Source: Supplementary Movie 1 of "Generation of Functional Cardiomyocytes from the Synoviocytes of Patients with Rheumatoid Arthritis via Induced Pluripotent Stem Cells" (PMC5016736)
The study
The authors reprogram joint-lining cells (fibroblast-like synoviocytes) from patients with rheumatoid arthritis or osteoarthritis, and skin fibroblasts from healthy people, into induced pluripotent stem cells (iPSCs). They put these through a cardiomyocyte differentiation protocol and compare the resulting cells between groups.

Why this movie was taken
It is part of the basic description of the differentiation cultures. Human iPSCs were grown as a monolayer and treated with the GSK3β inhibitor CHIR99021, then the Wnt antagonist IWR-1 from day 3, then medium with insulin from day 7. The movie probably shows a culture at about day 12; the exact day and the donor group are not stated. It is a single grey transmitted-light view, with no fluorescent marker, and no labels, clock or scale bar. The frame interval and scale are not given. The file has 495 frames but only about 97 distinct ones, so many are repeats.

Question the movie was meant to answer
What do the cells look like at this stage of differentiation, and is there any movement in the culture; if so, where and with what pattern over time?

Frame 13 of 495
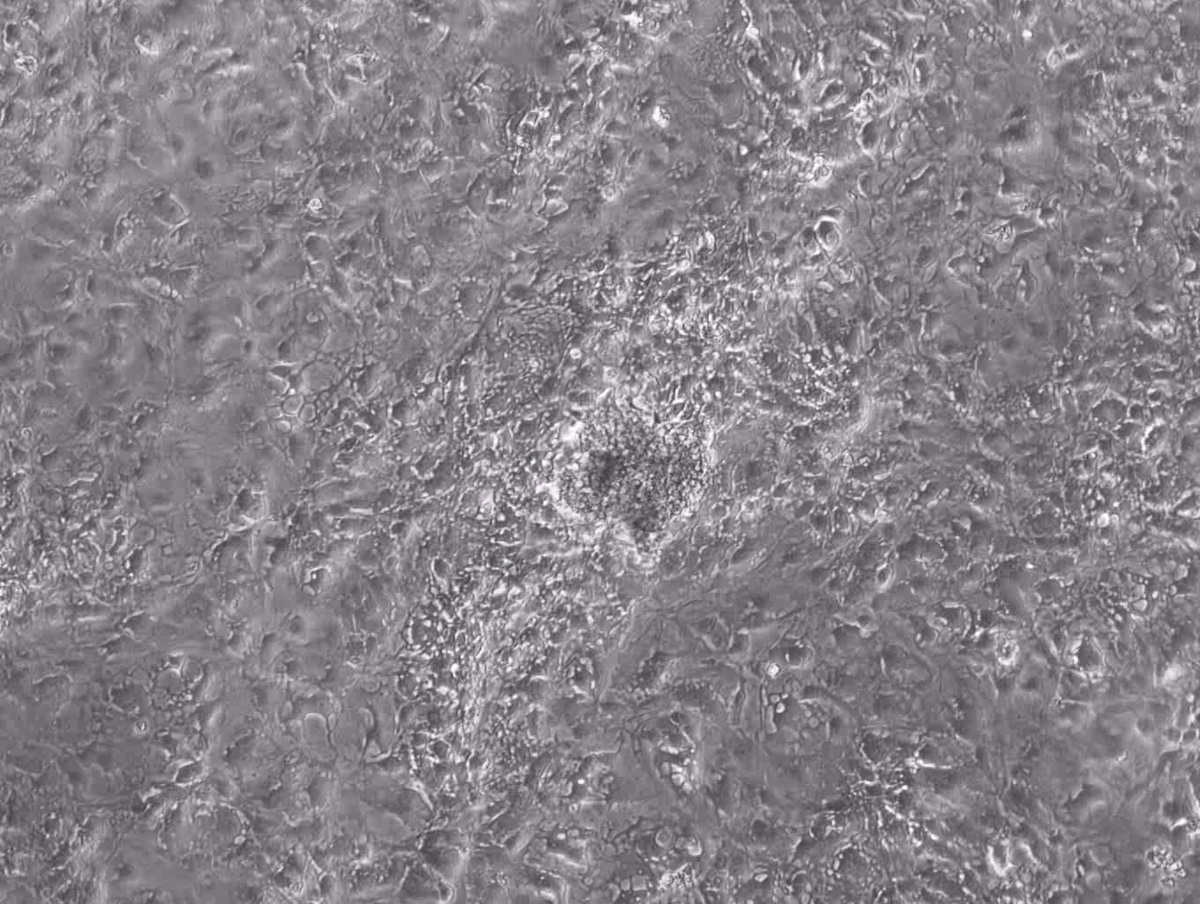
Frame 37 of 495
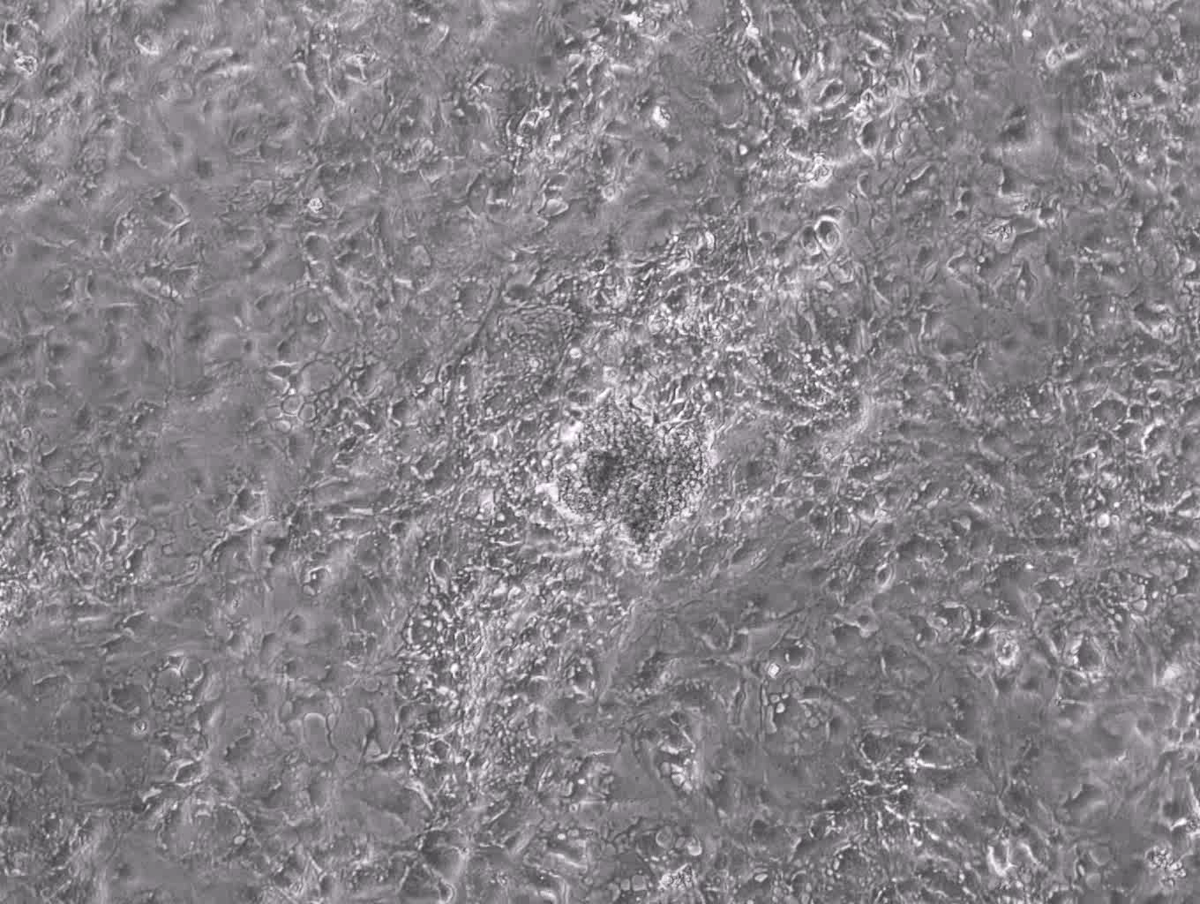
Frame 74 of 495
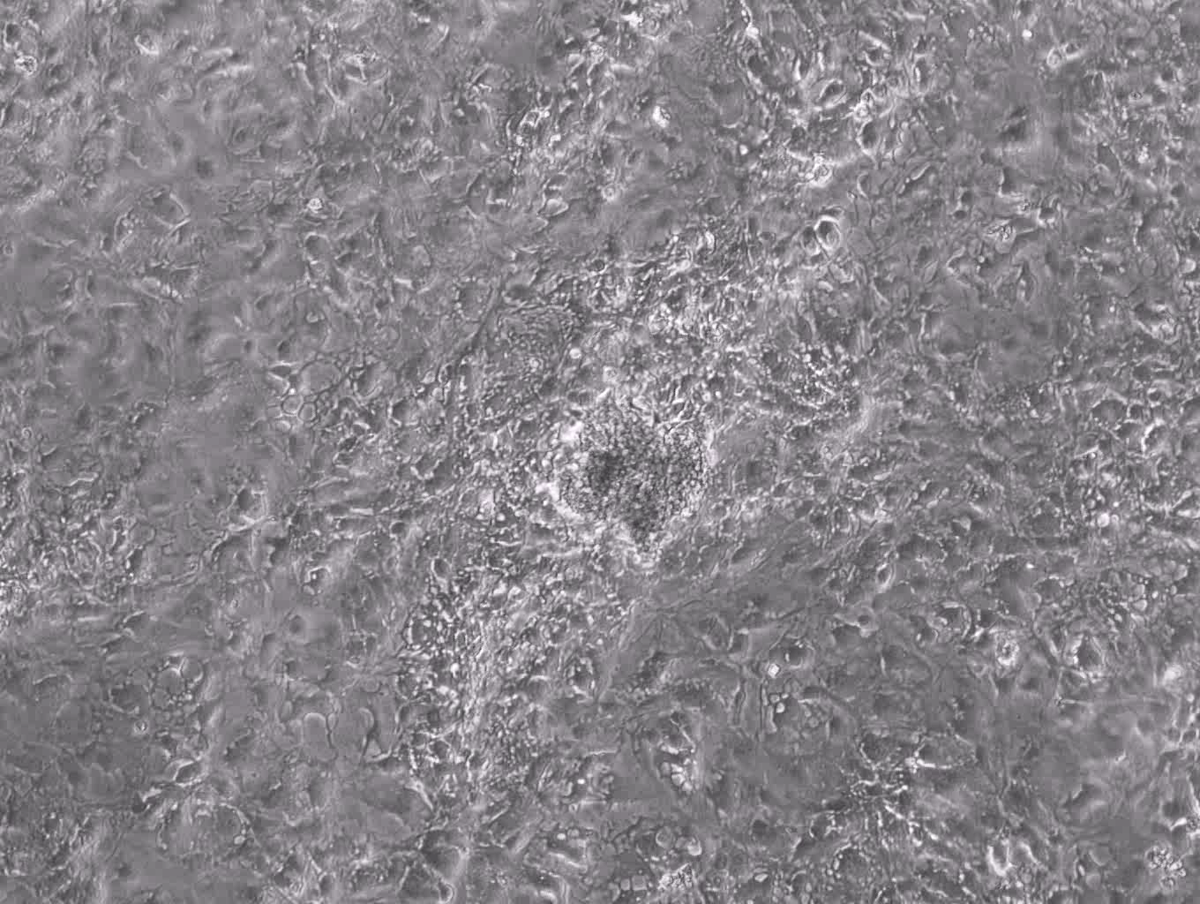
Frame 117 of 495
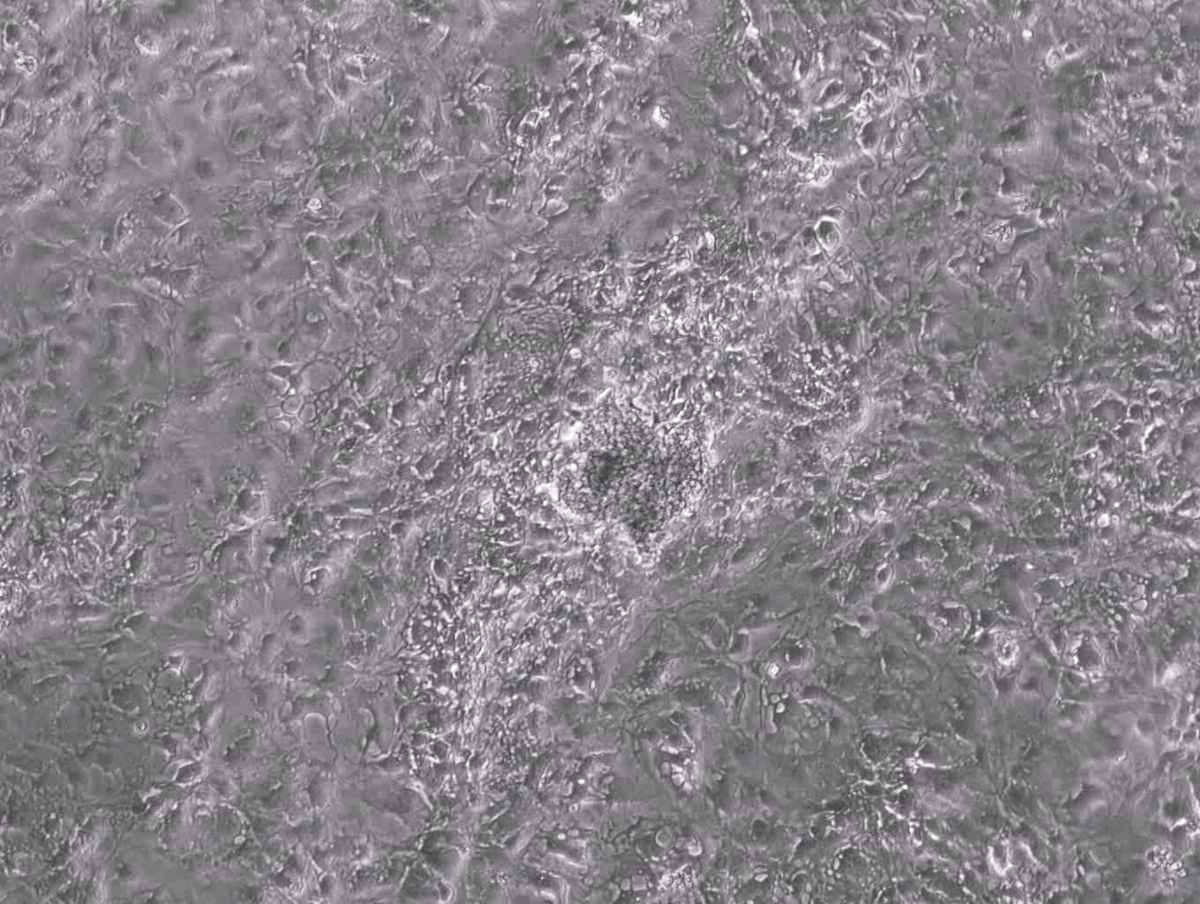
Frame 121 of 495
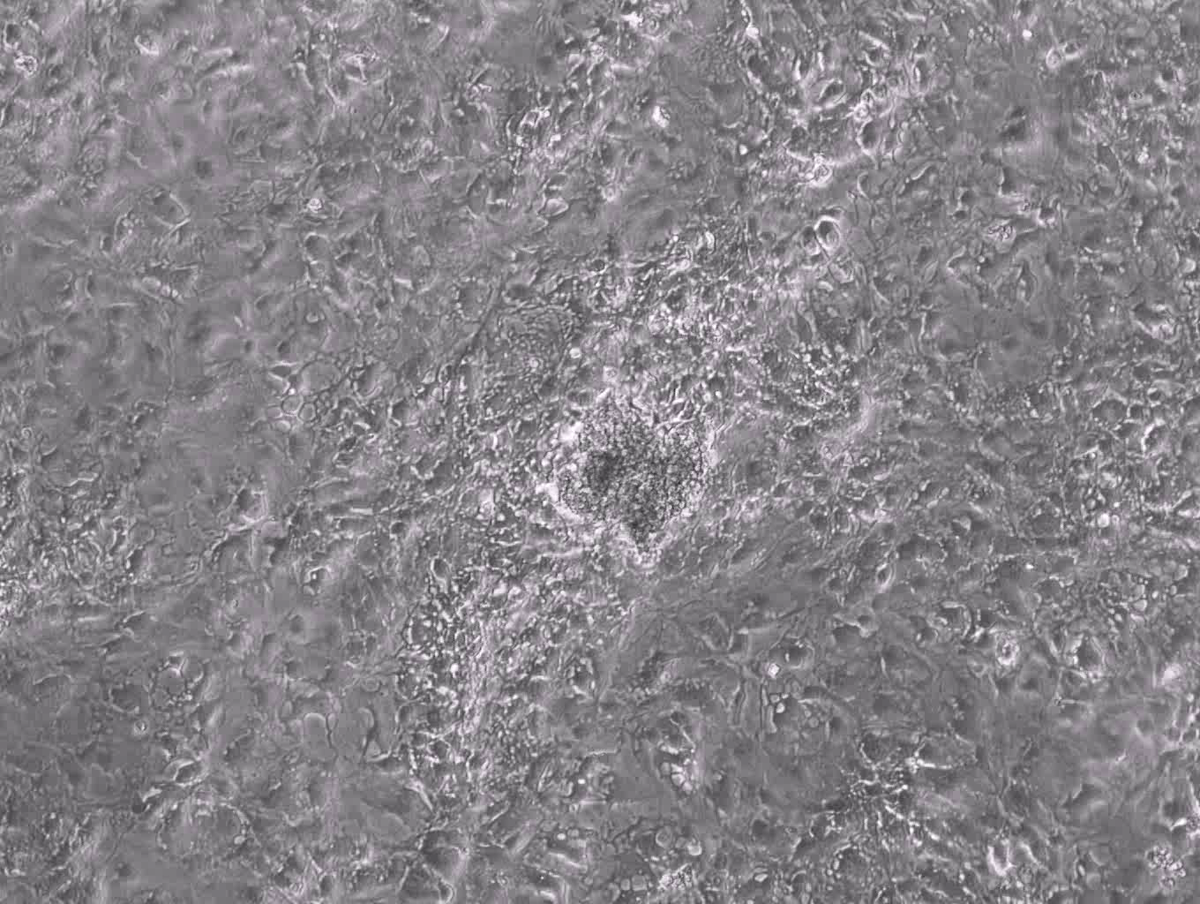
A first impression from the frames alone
The displayed order of the two contracting groups reverses midway (about frames 203-235), while rest images keep the same spacing. Lining up the states in the notes shows a pattern the summary missed. Rest images recur about every 32 frames from the start (21, 54, 85, 117, 149, 181, 214, 246, 279, 310, 342, 375, 407, 439, 471). Early on, the main held images mostly run: mound with tip, then stellate patch with partly shortened mound, then rest (for example 96, 107, 117 and 192, 203, 214). From 224 they run: stellate patch, then mound with tip, then rest (224, 235, 246, and so on to the end). The biological reading is that the leading pacemaker site moved from the mound to the stellate patch, or the conduction path changed. A strong rival is a change in capture cadence: the brief extra images (23, 151, 173, 183) stop shortly before the switch. A single dropped image would not reverse a three-state cyclic order, but a changed image interval or beat rate that alters the phase step per image could. The steady rest spacing also means some periodicity can be judged before frame 185, contrary to the summary.

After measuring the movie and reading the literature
Reversed beat order probably comes from skipped images
In one film of beating stem-cell-derived heart cells, two patches seem to swap which contracts first halfway through, but the image order is best explained by the first half showing only about every second image of one unchanged sequence.

The deciding test cannot be run: the file carries no true timestamps and the paper has no second movie. What follows rests on the order of 53 displayed states in one field.

The culture really beats. A central mound with its tip shortens, and a star-shaped patch at lower right also shortens, while flat tissue stays near noise. The film shows three kinds of image: patch shortened with the mound partly shortened (S), mound shortened with the patch relaxed (M), and rest (R). From frame 214, 26 of 26 changes follow S, M, R. Between 96 and 149, and again at 192-214, the order is M, S, R. The displayed order does reverse, but the first half is not one clean rhythm: 13 of its 25 changes already follow the late order.

This does not show that the leading site moved. Skipping every second image of S, M, R displays M, S, R. Two findings favour that. Six images before frame 203 last only two frames, and 6 of 6 of these quick changes are one forward step of the late order (chance about 0.01). Counting in that order gives a steady 1.996 images per slot before 203 and 1.007 after; the opposite order is irregular early on, and none of 20,000 shuffled sequences was as regular. One display grid spans the switch, with brief images at its boundaries.

Other measurements do not help or point elsewhere. Tissue drift fits image number better than plain file time, but a smooth curve does better in 8 of 15 tests and no fitted break falls at the switch. Drift slope halves only for mound S and R; M falls fourfold. Of four loose specks used as clocks, one favours file time, one is neutral and two favour image number.

The cause of skipping is untested. An exact halving of beat rate would give the same orders, but leaves the brief images unexplained. Neither reading changes the tissue order, and the film cannot say which patch leads, because coarser sampling would give the mirror image.

The paper uses the movie only to state that beating appeared on day 12; Figures 1-3 and the supplement do not plot its timing. Sampling that misrepresents a beating heart's motion is known (PMC7720908), as are changing activation sites in monolayers (PMC4452796). Nothing new in principle remains.

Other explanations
1. Exact halving of beat rate (2:1) under regular capture; order in the tissue unchanged. For: the phase step 2/3 to 1/3 of a cycle gives the same orders; the display grid is constant; speck 1 favours file time. Against: needs lock to the camera in both halves; the six 2-frame changes each advance a third of a cycle in about 0.12 of a 16-frame period unless mistimed; they vanish just at the switch. About 12%.
2. Real shift of pacemaker site or conduction path. For: activation sites do change in cardiomyocyte monolayers (PMC4452796). Against: 13 of 25 early changes already follow the late order, 6 of 6 brief changes fit it, M>S>R cannot be made regular early on, and state appearance does not jump. About 4%.
3. Mirror case: M>S>R is the true sequence and the second half skips images. Against: all six 2-frame changes become two-image jumps and the early index is irregular. About 6%.
4. Splice, reordering or other timing fault. Against gross reordering: specks and tissue drift progressively across the file. Fine-scale faults cannot be excluded. About 8%.
5. Codec artefact creating the states. Against: main states persist after refreshes; low-motion regions do lag until a refresh. Rejected.

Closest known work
PMC7720908 (opened): temporal aliasing in microscopy, shown on the beating zebrafish heart; it warns that motion seen under strobed sampling may not be the real motion sequence. Same: the class of artefact. Different: capture-time aliasing and a hardware remedy, not skipped images in a published file. Nothing new in principle is left; only this instance.
PMC4452796 (opened): neonatal rat monolayers, 30 s fluo-4 mapping; activation site changes, 1.3 sites on glass and 2.8 on PDMS. Same: the biology the reader proposed. Different: timed mapping; here the reversal is better explained by sampling.
PMC7511828 (opened): hiPSC-CM sheets with field potential and motion vectors; contraction starts at multiple sites and need not follow electrical order. Same: regional contraction order in transmitted light. Different: contraction timing measured together with field potentials; implies contraction order alone would not identify a pacemaker.
PMC3984432 (search summary only): video analysis of hiPSC-CM beating.

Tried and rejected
All frame changes as new images: rejected, 12n+1 changes are codec refreshes. Whole-field principal components as state: contaminated by rotating specks. Specks as an external clock: mixed, one of four against. Tissue drift as a clock: beats plain file time but not a smooth curve or freely placed break, and no break falls at the switch, so withdrawn as evidence for skipping. Twofold slope change: true only for mound S and R; M is fourfold. Counting in M>S>R order: irregular early. Naming the true leader: impossible with three images per cycle. Beats per minute: not given, frame rate unknown.

